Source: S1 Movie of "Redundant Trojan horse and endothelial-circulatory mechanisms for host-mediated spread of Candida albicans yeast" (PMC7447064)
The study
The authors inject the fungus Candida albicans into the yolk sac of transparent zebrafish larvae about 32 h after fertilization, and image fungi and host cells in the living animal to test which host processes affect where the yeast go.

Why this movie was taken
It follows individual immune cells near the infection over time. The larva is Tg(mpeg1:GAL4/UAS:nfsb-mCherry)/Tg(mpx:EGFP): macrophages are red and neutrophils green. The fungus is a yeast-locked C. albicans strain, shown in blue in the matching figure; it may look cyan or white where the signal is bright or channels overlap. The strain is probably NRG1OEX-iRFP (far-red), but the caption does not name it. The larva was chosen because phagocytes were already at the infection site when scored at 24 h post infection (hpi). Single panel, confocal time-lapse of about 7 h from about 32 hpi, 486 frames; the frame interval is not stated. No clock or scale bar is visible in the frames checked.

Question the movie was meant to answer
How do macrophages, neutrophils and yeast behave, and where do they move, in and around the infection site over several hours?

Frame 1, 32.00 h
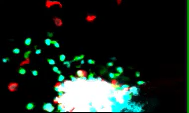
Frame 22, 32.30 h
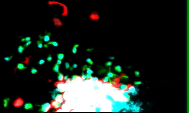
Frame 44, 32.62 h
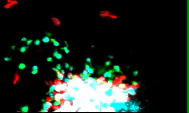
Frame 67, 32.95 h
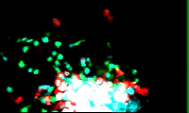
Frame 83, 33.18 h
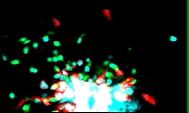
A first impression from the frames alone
Macrophage signal drains from the colony in a spatial order, by more than the visible departures seem to explain. Seen: at 32.0 h almost the whole colony has saturated mpeg1 overlap except one flank. Yeast-only patches open inside by 33.2 h, the half nearer the yeast-rich flank is mostly yeast-only by about 34.2-35.2 h, and by 39.0 h only scattered rounded mpeg1 bodies remain, mostly toward the halo side. The notes put strong overlap at three quarters falling to one fifth, with little change in bright yeast area. Only a modest number of macrophages are seen leaving. Inference: macrophages may die or lyse among the yeast, lose mCherry, or leave in depth. Several bright macrophages persist outside, so uniform bleaching is not enough. If macrophages die there, containment could fail without any visible burst. Bleed-through of saturated yeast signal into the mCherry channel could have inflated the starting value.

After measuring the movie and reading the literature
Macrophage cover over a yeast mass thins
Over seven hours in one live fish, the macrophages covering a mass of Candida yeast thin from a near-continuous sheet to scattered, smaller-looking bodies, a loss of the kind the source paper already reports, with some cells seen walking out, some fading of fluorescence, and no demonstrated cell death.

What cannot be tested comes first. The early frames are merged and saturated, so macrophages cannot be counted at the start; there is no depth or death marker; and my test for cells fading in place found only 4 of 17 planted fades. The cause is therefore open.

What is seen, in one larva, is a real loss of macrophage cover. Bright yeast pixels that are also red fall from 0.79 to 0.26 over seven hours, and a fixed yeast-bright core from 0.97 to about 0.3. Spill of yeast signal into red is not the main reason, since saturated yeast later carries little red and the red resolves into moving bodies.

The claimed order is partial. The yeast-rich right flank opens first, but the last fifth to open is second from the left, the flank partly refills, and the halo-facing band ends no fuller than the rest. Yeast brightness is not constant: its bright area shrinks by a third while haze doubles.

Some macrophages do leave. One patch is seen opening as cells crawl right and off. Strict crossings run 13 out to 3 in, and 11 to 5 when the film is tracked backwards; away from the cut lower border they are only 7 to 2. Against departure as the whole answer, 89 tracks end unresolved inside the yeast, although 114 begin there too. Once bodies can be told apart, their number falls by 29% while red area falls by 58%, so much of the loss is smaller-looking bodies. Rounding, separation, dimming and focus could all do this. An isolated cell outside dims about fourfold, yet fourfold gain restores only 0.50 of the core. Death in place is neither shown nor excluded: one in-colony track faded.

None of five other movies is a clean repeat. S12 falls with equal dimming outside the yeast, which favours fading; S13 falls without it, but its yeast mass moves; both have blocked blood flow. S2, S4 and S18 are not comparable.

The paper already has the biology. S5 Fig shows macrophages at the site falling by 40 hpi, the text poses leaving against dying, and Fig 2A tracks exits from this colony. Figs 1 and S10 add no overlap time course. What is left, a patchy map from one saturated projection, does not carry a new claim. My judgement: mixed emigration and shrinking or dimming signal, about 65%; dimming or focus alone, 20%; mainly death, 12%.

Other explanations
1. Death or lysis in place as the main cause, about 12%. For: the paper says earlier work in the photoconvertible line found macrophages with fungi tend to die at the site; 89 tracks end unresolved inside the yeast; bodies shrink and round. Against: only 1 in-colony track ended at under half its peak. That null is weak, as only 4 of 17 planted fades were recovered.
2. Bleaching, focus or depth loss as nearly the whole effect, about 20%. For: channels dim or blur (halo blue/green 0.68 to 0.29, halo green 204 to 154, yeast edges soften); area per body nearly halves; in S12 dimming inside and outside run together. Against: gain test, bodies still saturated at the end, red edge sharpness unchanged at 73, and the visible crawl-off.
3. Early overlap mostly yeast bleed-through, about 3%. Against: red-free saturated yeast and cell-shaped red.
4. Rounding and separation of a roughly constant number: contributes, and is included in the mixed account. For: 24 to 17 bodies against a 58% area loss. The starting number is unmeasurable.

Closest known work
PMC7447064 (source, opened): same fall in macrophages, same two explanations, same movie. Differs: counts per larva at three times and manual exit tracks, not coverage over time. It cites earlier work (its ref. 29, not identified or opened) in which macrophages with fungi tend to die at the site. What is left as new is only a patchy coverage map from one saturated projection. PMC6520444 (opened by word search only): Candida in zebrafish swimbladder; the words searched gave no account of macrophage loss. Not opened, abstracts only: PMC3430864, non-lytic expulsion of C. albicans from intact cultured macrophages, a different event; PMC5715939, slowed macrophage migration in Candida biofilm in culture.

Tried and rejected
Bleed-through as main cause: rejected. Dimming alone: gain test fails to restore coverage, with the black-level caveat. Whole-movie cell balance: abandoned, merged early frames and broken tracks (251 tracks of 20+ frames from 768). The first exit tally (26 against 5) was too loose; tightened to 13 against 3. Fades in place: 1 hit, but 4 of 17 planted fades recovered, so not evidence of absence. S2, S4 and S18 as replicates: not comparable. Vessel red haze as released fluorophore: no steady trend.

